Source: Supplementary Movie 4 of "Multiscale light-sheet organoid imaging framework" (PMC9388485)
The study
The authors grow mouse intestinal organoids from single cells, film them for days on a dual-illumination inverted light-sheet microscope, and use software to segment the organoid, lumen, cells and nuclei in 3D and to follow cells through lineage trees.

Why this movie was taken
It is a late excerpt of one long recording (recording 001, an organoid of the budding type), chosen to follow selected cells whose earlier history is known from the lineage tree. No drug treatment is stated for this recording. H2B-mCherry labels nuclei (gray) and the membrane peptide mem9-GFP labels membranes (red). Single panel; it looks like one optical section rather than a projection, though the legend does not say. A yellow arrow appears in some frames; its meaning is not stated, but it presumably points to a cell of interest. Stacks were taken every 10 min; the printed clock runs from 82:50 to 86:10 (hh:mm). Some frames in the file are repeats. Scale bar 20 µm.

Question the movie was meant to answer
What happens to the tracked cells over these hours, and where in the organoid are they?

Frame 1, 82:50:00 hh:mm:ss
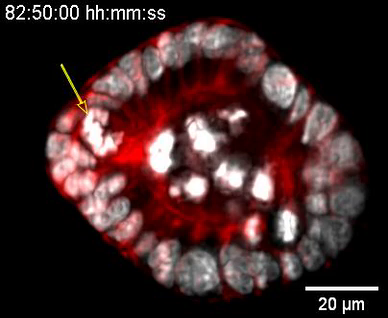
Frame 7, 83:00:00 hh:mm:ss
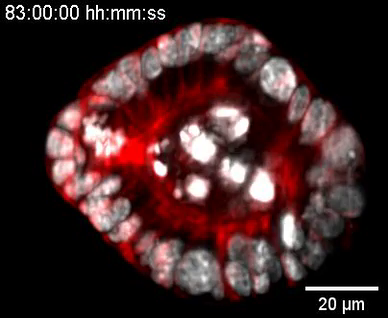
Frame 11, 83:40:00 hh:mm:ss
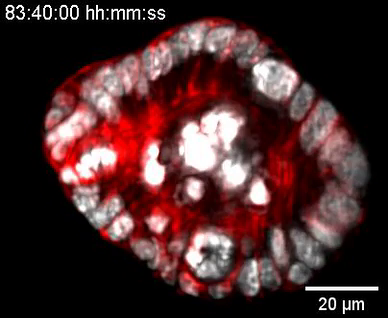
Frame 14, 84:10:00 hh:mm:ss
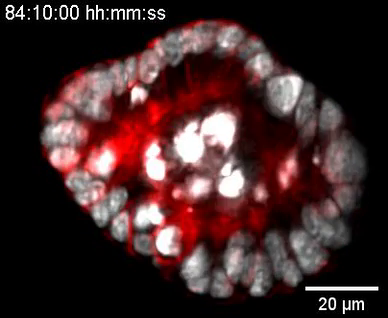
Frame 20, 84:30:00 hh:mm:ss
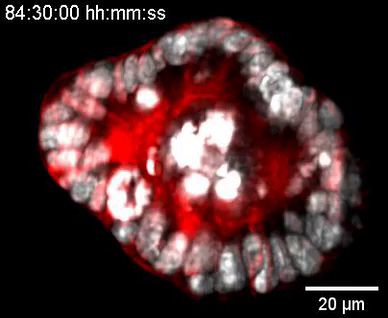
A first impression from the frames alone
Oversized mitotic figures cluster at the tapered end and lower flank. Seen: the arrowed figure (82:50), the ragged cluster at 83:40-83:50, the lower-flank ring at 83:40 and the ring or filled mass at 84:30-84:40 span about 12-15 µm, while the bar near the opposite end at 82:50 spans about 9 µm. Inference: a clone of cells with excess DNA may share this region, so the forming bud would be partly built from, and partly purged of, polyploid cells. Different viewing angles (plate face-on or edge-on) can also change apparent size.

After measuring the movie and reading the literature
Giant dividing cells near a bud: already reported
Four dividing cells in one optical slice of a young gut organoid have unusually large chromosome masses and lie toward one future bud, but large non-dividing nuclei lie elsewhere too, and the paper already identifies one of the four as the offspring of a failed division and reports that such cells are often shed into the gut cavity.

Two tests that would settle this could not be run: 3D DNA content of each mitosis, and the ancestry of the three unmarked large figures. What follows rests on one saturated optical slice.

The first reader noticed oversized dividing cells near the pointed end. The sizes are real. Scaled to neighbouring interphase nuclei, 4 of 4 named figures measure 13-15 µm and 55-115 µm2, above all 5 usable figures at the right and lower right (9-10 µm, 19-42 µm2). Viewing angle does not explain the clearest case: C is an edge-on plate of about 15 µm, seen to form from one large round nucleus, against 9-10 µm for three small edge-on plates. A brightness gradient inflates the left side, but size survives local scaling. Summed H2B is less helpful: figure A is barely above figure F, with saturation in both. Excess DNA is the likely inference, best supported for C.

The clustering is weaker. Three of 4 large figures are in the tapered end or on its lower flank; C lies mid-bottom. A post hoc test of left-right position gives p = 0.0095 for 4 large against 6 small, but 0.012 to 0.17 depending on three ambiguous bodies, and the rank correlation of size with position is not significant. One ambiguous body, arrowed at 84:50, is in fragments at the next time point and reads as dying. Large round interphase nuclei are not confined to the bud: 3 of 148 detections in the left third, 11 of 224 in the right, including a persistent one on the right shoulder. Movie 1's projection of the same organoid shows large figures mainly at left and lower left, but by eye, and it is no independent repeat.

The explanation offered, polyploid cells partly building and partly purged from the bud, is essentially why the authors made the movie. They report failed cytokinesis, enlarged nuclei in the progeny including this recording, and about 46% extrusion against 5% in other cells; Fig. 5g labels the bud and arrows cell A. C's preceding nucleus fits their merged-progeny curve, though C itself is unmarked. Their text limits "bud partly built from": surviving progeny are said to end in the villus, not the crypt.

What I did not find there is a map of mitotic size around the organoid. Four events in a plane probably chosen to follow such cells cannot establish a bud bias. Seven searches found no closer report. Verdict: large mitoses confirmed, clustering suggestive only, biology already in the source paper.

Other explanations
1. Viewing angle. Can enlarge ring D, but not edge-on plate C. About 5% as the whole explanation; it remains open for A, B and D individually.

2. Brightness gradient and saturation. Mean nuclear brightness is about 145 at left and 97 at right, so fixed thresholds enlarge left figures. The size difference survives local scaling, but summed H2B does not separate A from F. About 5% as the whole explanation.

3. Few polyploid mitoses sampled in a plane probably chosen to follow merged progeny in the bud, with no real enrichment. Favoured for the clustering, about 75%. For: n = 4, post hoc tests running from 0.0095 to 0.17, C mid-organoid, large interphase nuclei elsewhere. Against: the strict test, and the same organoid's projection showing large figures mainly at left/lower left by eye.

4. Dying nuclei mistaken for mitosis. Fits E and lumen debris, perhaps M and N. Does not fit C (round nucleus, ring, plate) or A (two separate masses at 83:10-83:20). B's end is not clear.

5. Two nuclei overlapping, or a binucleate cell entering mitosis. Cannot be excluded for B or D without z data, about 10-15%; unlikely for C, which comes from one round nucleus.

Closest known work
PMC9388485 (opened; source paper) is nearest. Same: this recording, this arrowed cell, polyploid progeny in a growing bud and their loss into the lumen. Differs: it measures interphase nuclear and cell volume and fate, not mitotic chromatin size by position. Left as new: only a suggestive, untested position bias of 4 large mitoses.

PMC9300461 (opened, organoid passages only). Chromosome mis-segregation in cell lines and human intestinal organoids; about which chromosomes missegregate, not oversized mitoses near a bud.

PMC11090133 (search opening only, not opened). Binucleated human hepatocytes arise by late cytokinetic regression in organoids; similar origin, different tissue.

PMC7250578 and PMC3208627 (search openings only, not opened). Mitosis and evolution of tetraploid cultured cells; background.

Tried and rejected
Fixed-threshold sizing was biased by the left-right brightness gradient and merged neighbours; replaced by local scaling. Watershed splits and fuses some nuclei and is used only for coarse interphase size. Summed H2B as a ploidy measure was rejected because of saturation; it did not separate A from F. Correlation of size with x over all figures was not significant. E dropped as a mitosis because it fragments; L, M and E kept as sensitivity cases; N left out. Movies 2 and 3 do not show the bud stage in the frames viewed. Seven literature searches gave no closer paper.

